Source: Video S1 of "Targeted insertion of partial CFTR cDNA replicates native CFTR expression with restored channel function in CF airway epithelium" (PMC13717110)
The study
The authors edit airway basal stem cells from people with cystic fibrosis, using Cas9/gRNA and an integrase-defective lentiviral donor to insert CFTR exons 2-27 into CFTR intron 1 (TI-1). The cells, not selected for editing, are grown into airway epithelium at air-liquid interface and tested.

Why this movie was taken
It is raw live imaging used to measure mucociliary transport. A 4-week culture from TI-1-treated cells (F508del/F508del if Video S1) was washed of mucus 48 h earlier and pretreated with 20 µM forskolin. Single greyscale micro-optical coherence tomography (μOCT) view, with no fluorescent marker; brightness is back-scattered light. Captured at 40 frames/s, 512 lines per frame; no clock or scale bar. The paper does not label the bands in the frames.

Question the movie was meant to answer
Does mucus move over this culture, and if so how fast?

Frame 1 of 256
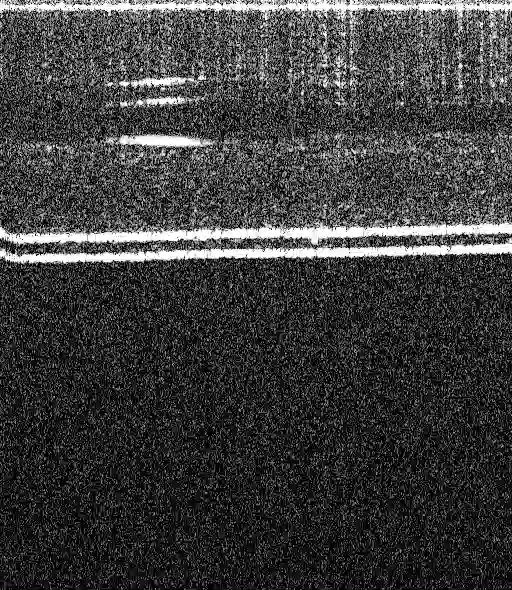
This is a reconstituted human airway epithelium seen in cross-section. Basal stem cells from a donor with cystic fibrosis, now carrying CFTR exons 2-27 in some of their genomes, have had four weeks to make ciliated and secretory cells. In healthy airway, CFTR passes chloride and bicarbonate to the apical surface, water follows, and mucins unfold into a hydrated gel that cilia can push over a thin periciliary layer. Without CFTR, the gel is dehydrated, dense and slow. Forskolin raises cAMP, so PKA should open whatever CFTR reaches the membrane, and the test is whether a mosaic of edited and unedited cells can move the mucus made in the 48 h since washing.

Back-scatter gives the contrast. The continuous paired bands are probably the two faces of the support filter, with the epithelium in the speckled zone above them. The short, very bright streak is probably a flat patch of liquid or mucus surface facing the beam, with a faint layer continuing at its depth. The two weaker streaks above it match the filter pair's spacing, so they may be interference ghosts rather than mucus strata. Individual cilia and a clear cell-mucus boundary are not resolved, and one frame cannot show whether anything moves.

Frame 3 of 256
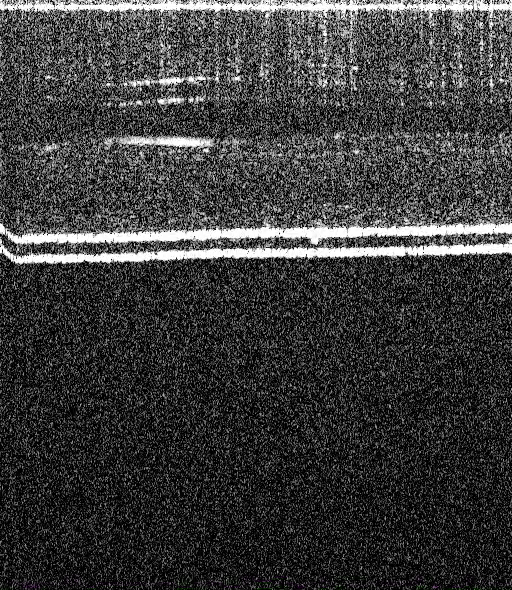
The apical liquid or mucus surface returns light differently over this interval, but nothing has clearly been carried along it. The flat patch dims and thins, most strongly on one side, while its two ends stay nearly in place, and a small patch farther along the same layer becomes slightly brighter. The second frame repeats the first, so the change takes one true frame step, about 25 ms. Ciliary beats in other human airway cultures last roughly 100-200 ms, so a stroke could be tilting or rippling the surface. The apparent bend of the filter at the edge of the field also shifts, but it is probably where the scanner turns around rather than a bend in the filter; the rest of the filter stays put, so jitter explains little of the change in the patch. Even healthy mucus would travel only a few micrometres at most in this time, so the lack of displacement says nothing yet about CFTR rescue.

The upper streaks fade with the patch, and the small bright spot has its own faint pair above it, which strengthens the ghost reading.

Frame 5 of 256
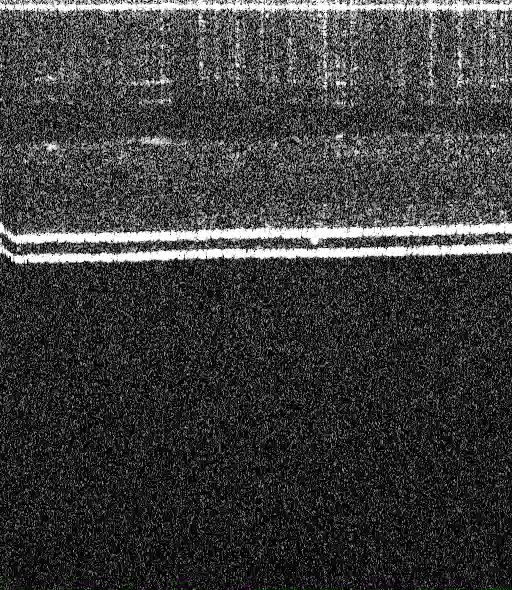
The apical liquid or mucus surface is probably changing its tilt or curvature, rather than sliding along the epithelium. Its strongly reflecting patch first breaks into two weaker pieces and then shrinks to one faint, slightly domed remnant within the original footprint, all in about 50 ms. The filter and the small defect on it hold steady meanwhile, so movement of the whole sample is an unlikely explanation. In other human airway cultures 50 ms is a quarter to half of a ciliary beat, so strokes beneath could be rippling the surface, although no cilia are resolved. Surface material carried across the imaging plane would also fade in place, without in-plane displacement.

Small scattering spots on either side of the patch stay almost where they were, so no in-plane transport is evident. The interval is too short to call the mucus stalled or to judge CFTR rescue. The upper streaks again shrink with the patch, as ghosts should.

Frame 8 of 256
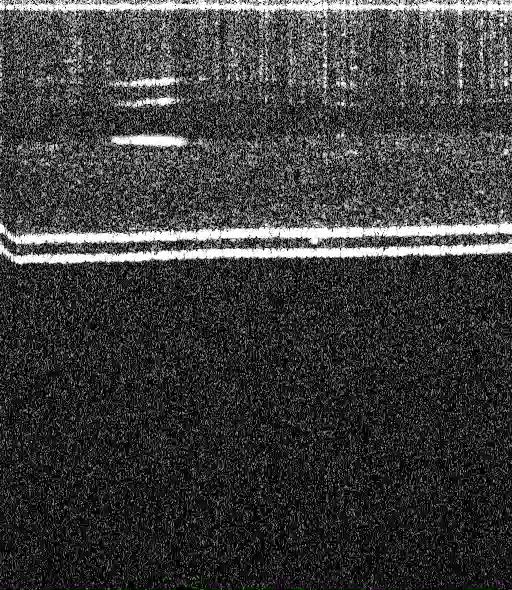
Cilia are probably rocking the apical liquid or mucus surface back and forth. The reflecting patch, nearly lost at the last note, returns bright within its original footprint, though it is still about a fifth shorter than at the start. The reflective spot beside it does roughly the opposite, brightest when the patch was faintest and weaker now, as expected if a ripple tilts neighbouring stretches toward the beam in turn. The filter and its defect stay put, so whole-sample motion is unlikely.

Recovery in place also weakens the earlier idea that surface material was being carried across the imaging plane. One frame in five is a repeat, so this dim-and-recover sequence takes about 125 ms. With the patch not yet back to full length, a whole cycle must be longer, and the rate no more than about 8 Hz. That fits ciliary beating in other human airway cultures, but one unfinished cycle does not establish a rhythm.

F508del epithelia also beat their cilia, so oscillation is not CFTR rescue. That needs net displacement of mucus, and none is visible yet.

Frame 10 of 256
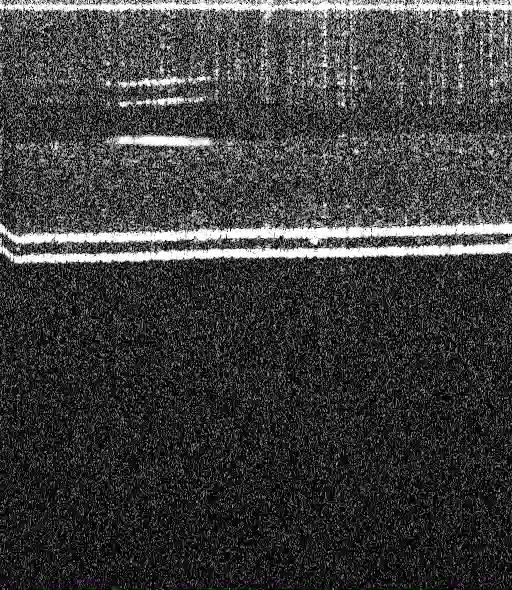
The apical liquid or mucus surface is probably flattening, so that a longer stretch now faces the beam, with cilia beneath the likely drivers. The reflecting patch spreads in one direction by nearly a third of its width in about 50 ms, first as a faint tail and then as a continuous reflection. Its other end barely retreats and the patch thins, so it lengthens rather than shifting as a unit, which argues against mucus being carried along. The filter defect stays put.

Had mucus moved with that edge, and if scan lines lie about 1 µm apart, it would be travelling roughly 0.5 mm/s, several times faster than healthy airway usually manages. A passing wave or tilt is more plausible, and gives no transport speed.

The upper streaks lengthen too and slope as the narrowing surface-to-filter distance predicts, further supporting interference ghosts. CFTR rescue remains untested without trackable mucus particles.

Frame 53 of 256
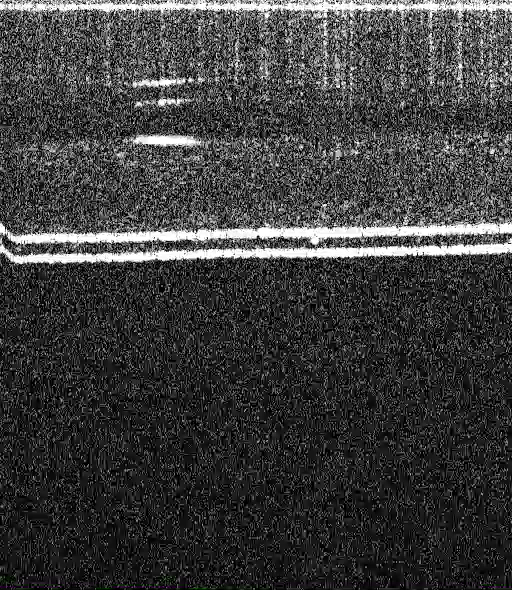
Mucus is probably being carried along the epithelium while the surface goes on rocking. Averaged over a beat, the reflecting patch has advanced about 19 scan lines in just under a second, both ends in the same direction, past a filter defect that stays fixed. Faint inclusions elsewhere in the surface layer drift the same way, mostly at about 16 lines/s, although a few hold still. A punctate line beneath a darker gap, probably the apical cell border with its cilia, does not move. A moving layer over a fixed cell surface fits transport better than a change of tilt alone. μOCT of this kind typically spreads 512 lines over 0.5 mm (PMC3553101), so if that holds here the patch moves at roughly 22 µm/s and the inclusions at about 16 µm/s.

The rocking continues, probably driven by cilia: the patch is compact, fades to a broken trace, returns bright and wide, then narrows again. The lengthening in the last note was a passing phase, not lasting flattening. The cycle takes about 175 ms, or 5.7 Hz, once the repeated frames are discounted.

The surface stays within about one line of its earlier height above the filter, so no swelling of the apical liquid is visible; forskolin was added beforehand. Transport alone does not show CFTR rescue.

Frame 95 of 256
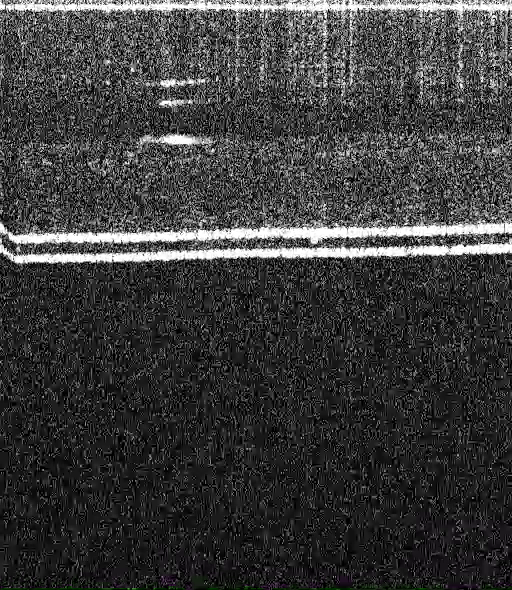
The mucus is probably still advancing, and the cilia are keeping up a steady beat beneath it. Over this interval the beat-averaged reflection moves on by about 15 scan lines, near 18 lines/s, and inclusions elsewhere in the surface layer correlate with motion in the same direction at about 16 lines/s. That agreement matters because a mirror-like reflection could shift through reshaping of the surface alone, whereas inclusions should travel with the material. At about 1 µm per line this is roughly 1 mm/min.

The fast deformation repeats on top of this drift. From a narrow, domed reflection the patch widens along the surface, splits, leaves its brightest part at the far end, then fades there as the dome returns near its starting place. The two ends take turns being bright, as when a crest rocks; a ripple crossing it could look similar, and metachronal waves are not resolved. The cycle takes about 175 ms once repeats are discounted, close to 5.7 Hz and matching the last one.

The fast excursion is therefore not itself transport; the slow displacement left after each beat is. The nearly unchanged height shows no detectable liquid accumulation over this second. Without an unedited culture, the movement cannot be credited to CFTR.

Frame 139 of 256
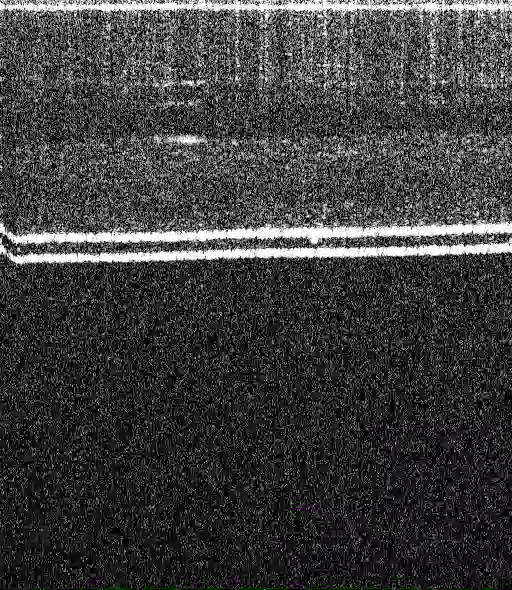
The mucus surface is probably still being carried forward, a little more slowly, while cilia rock it at much the same pace. The beat-averaged reflection has advanced about another 12 scan lines in the same direction, near 14 lines/s, with both of its ends moving past the fixed filter. At about 1 µm per line that is roughly 0.8 mm/min. Other inclusions in the layer are too faint and brief in this interval to give an independent speed, so reshaping of the surface cannot be excluded from this stretch alone.

Within the last cycle the reflection starts as a broken trace and becomes compact and bright. It shifts along the surface by up to its own width, holds there, then narrows and reappears dimly near its start. That out-and-back path takes about 175 ms, or 5.7 Hz, and is rocking rather than carriage. The reflection travels without the clear splitting seen last time, so the form of the deformation varies between cycles.

The surface's nearly unchanged height above the filter shows no net liquid gain or loss. A mobile, deformable surface does not by itself establish hydration or CFTR rescue.

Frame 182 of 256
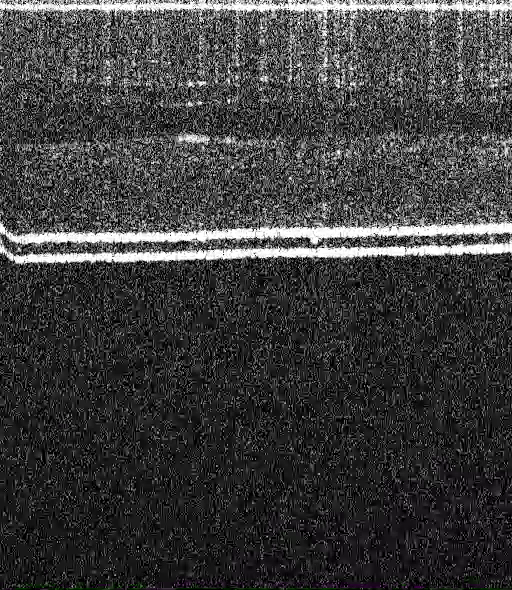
The mucus is probably still creeping forward beneath its rocking surface. The beat-averaged reflection has moved on by about 13 scan lines, near 15 lines/s, and has become somewhat shorter. Inclusions farther along the surface layer favour the same direction at about 14-20 lines/s, although that signal is barely above chance here. At about 1 µm per line both agree with roughly 1 mm/min.

In the last cycle the reflection stays compact, widens abruptly to about twice its length, fades to a broken trace, then re-forms near its start, again at about 5.7 Hz. The fainter surface slopes down on both sides, so the bright stretch is probably the crest of a shallow mound. Because that crest has moved while the epithelium beneath has not, it is more likely a mound of mucus or liquid than taller epithelium. A small tilt would move or stretch the highlight along the crest without carrying material, so the quick widening is not flow.

The small scatterers lower on the flank do reappear in the same place. They belong to the fixed punctate line under the surface layer, probably the apical border and cilia, so their stillness does not mean stalled mucus. The surface's nearly steady height shows no detectable net liquid gain or loss, and CFTR rescue remains untested.

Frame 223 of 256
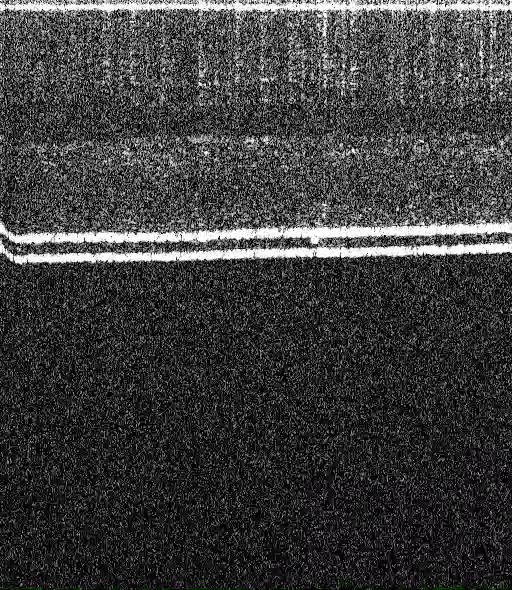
The crest of the airway surface has kept moving, so it is probably mucus being carried rather than something anchored to the epithelium. Its beat-averaged reflection advances about another 11 scan lines in this interval, near 14 lines/s, and has now travelled about 70 lines in roughly 4.4 s. At about 1 µm per line that is close to 16 µm/s, below the average of about 24 µm/s reported by μOCT in human bronchial cultures, where wells varied widely (PMC3553101). Taller epithelium beneath could not travel like this, because the cells and filter stay fixed. Inclusions farther along are mixed here: some move forward, one holds still, so the layer may not be moving evenly.

The rocking goes on at about 6 Hz, probably driven by cilia. The reflection breaks into two faint pieces, returns bright, reaches full width, then shrinks and breaks up again in about 150-175 ms. The filter's stillness does not rule out vibration of the liquid alone, so beating remains an inference.

The surface has neither risen nor sunk measurably. Transport is supported, but one field cannot say whether edited CFTR is responsible.

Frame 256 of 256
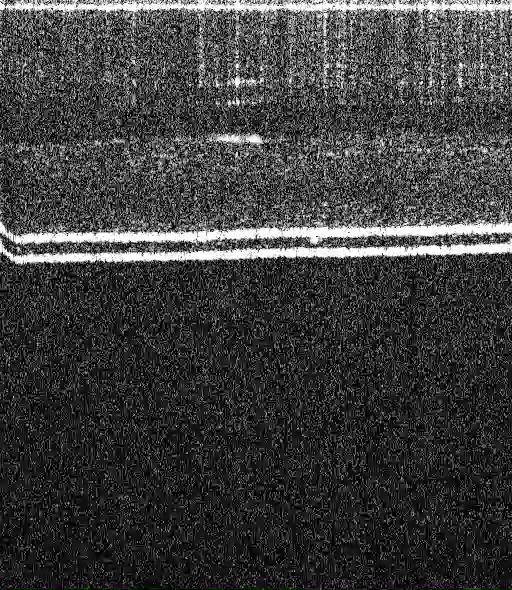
The cilia are probably still beating at about 5.7 Hz, and the mucus crest is still advancing as it rocks. Averaged over a beat, the reflection gains roughly another 8 scan lines in this shorter interval, bringing the total to nearly 80 lines in about 5 s, or about 15 lines/s. At about 1 µm per line that is roughly 15 µm/s, or 0.9 mm/min. No separate inclusion gives a reliable speed in these last frames.

In the last cycle the brightest part of the reflection jumps to the far end of its footprint in about 25 ms, stays there for about 50 ms, then drops much of the way back within a frame step. It breaks into faint pieces before jumping out again. Outward and return steps are both fast, so this cycle does not show an effective stroke and slower recovery. The crest rocking under the beam explains it well enough, and a wave passing beneath cannot be excluded.

The reset each cycle is not carriage, but the small advance that remains is. The surface is neither higher nor lower. The movie therefore supports transport over an active surface; CFTR rescue must be judged against unedited and healthy cultures.

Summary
In airway epithelium, CFTR-dependent anion secretion draws water into the surface layer, so mucus hydrates and beating cilia can carry it. Over about 5.1 s (205 distinct frames at 40/s; one in five is a repeat), two motions overlap. The surface rocks at about 5.7-6 Hz, probably driven by unresolved cilia, and it drifts steadily one way along the epithelium.

Averaged over each beat, the reflecting crest advances nearly 80 scan lines, about 15 lines/s, about a quarter of it by frame 53. Faint inclusions in the surface layer mostly drift the same way, typically 16-24 lines/s; a few hold still. Beneath a darker gap, probably periciliary liquid, a punctate line at the apical cell border stays fixed, as do the epithelium and filter. A moving layer over fixed cells fits mucus transport better than reshaping alone. Surface height changes by only a line or two.

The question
Mostly yes: mucus probably moves. If lines are about 1 µm apart, as is typical of this instrument (0.5 mm over 512 lines, PMC3553101) but not calibrated here, the crest moves at about 15 µm/s (0.9 mm/min) and typical inclusions at about 16-24 µm/s (1.0-1.4 mm/min). Inclusions are faint and not all agree, and flow across the imaging plane would be missed. The speed alone does not show rescue. In another μOCT study, untreated F508del/F508del cultures averaged 1.0 mm/min, and 2.4 with lumacaftor/ivacaftor (PMC9602792). Without unedited and healthy cultures from this study, one field cannot credit CFTR editing.

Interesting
1. The surface advances while it rocks, averaging about 2.5-3 scan lines per cycle. Each ciliary stroke may ratchet mucus forward, with most displacement recovered elastically. Confidence is high for rocking plus drift, low for ratcheting. Faster imaging with tracer beads, while ciliary beating is slowed, would test it.

2. The reflection shortens by about a quarter as it travels, its trailing end advancing more than its leading end. The mucus crest may be becoming more curved, or a different stretch may now face the beam. Its peak brightness does not fall consistently. Volumetric scans tracking surface shape would separate these.

3. The crest's two ends brighten nearly in antiphase, as if it rocks, and outward and return steps are about equally common. No effective or recovery stroke can be read from it. The apical border flickers at about 6 Hz more than the epithelium below, which suits cilia there, but the filter flickers too, perhaps because light crosses the rocking surface. High-speed en face imaging of cilia, matched to bead direction, would decide.

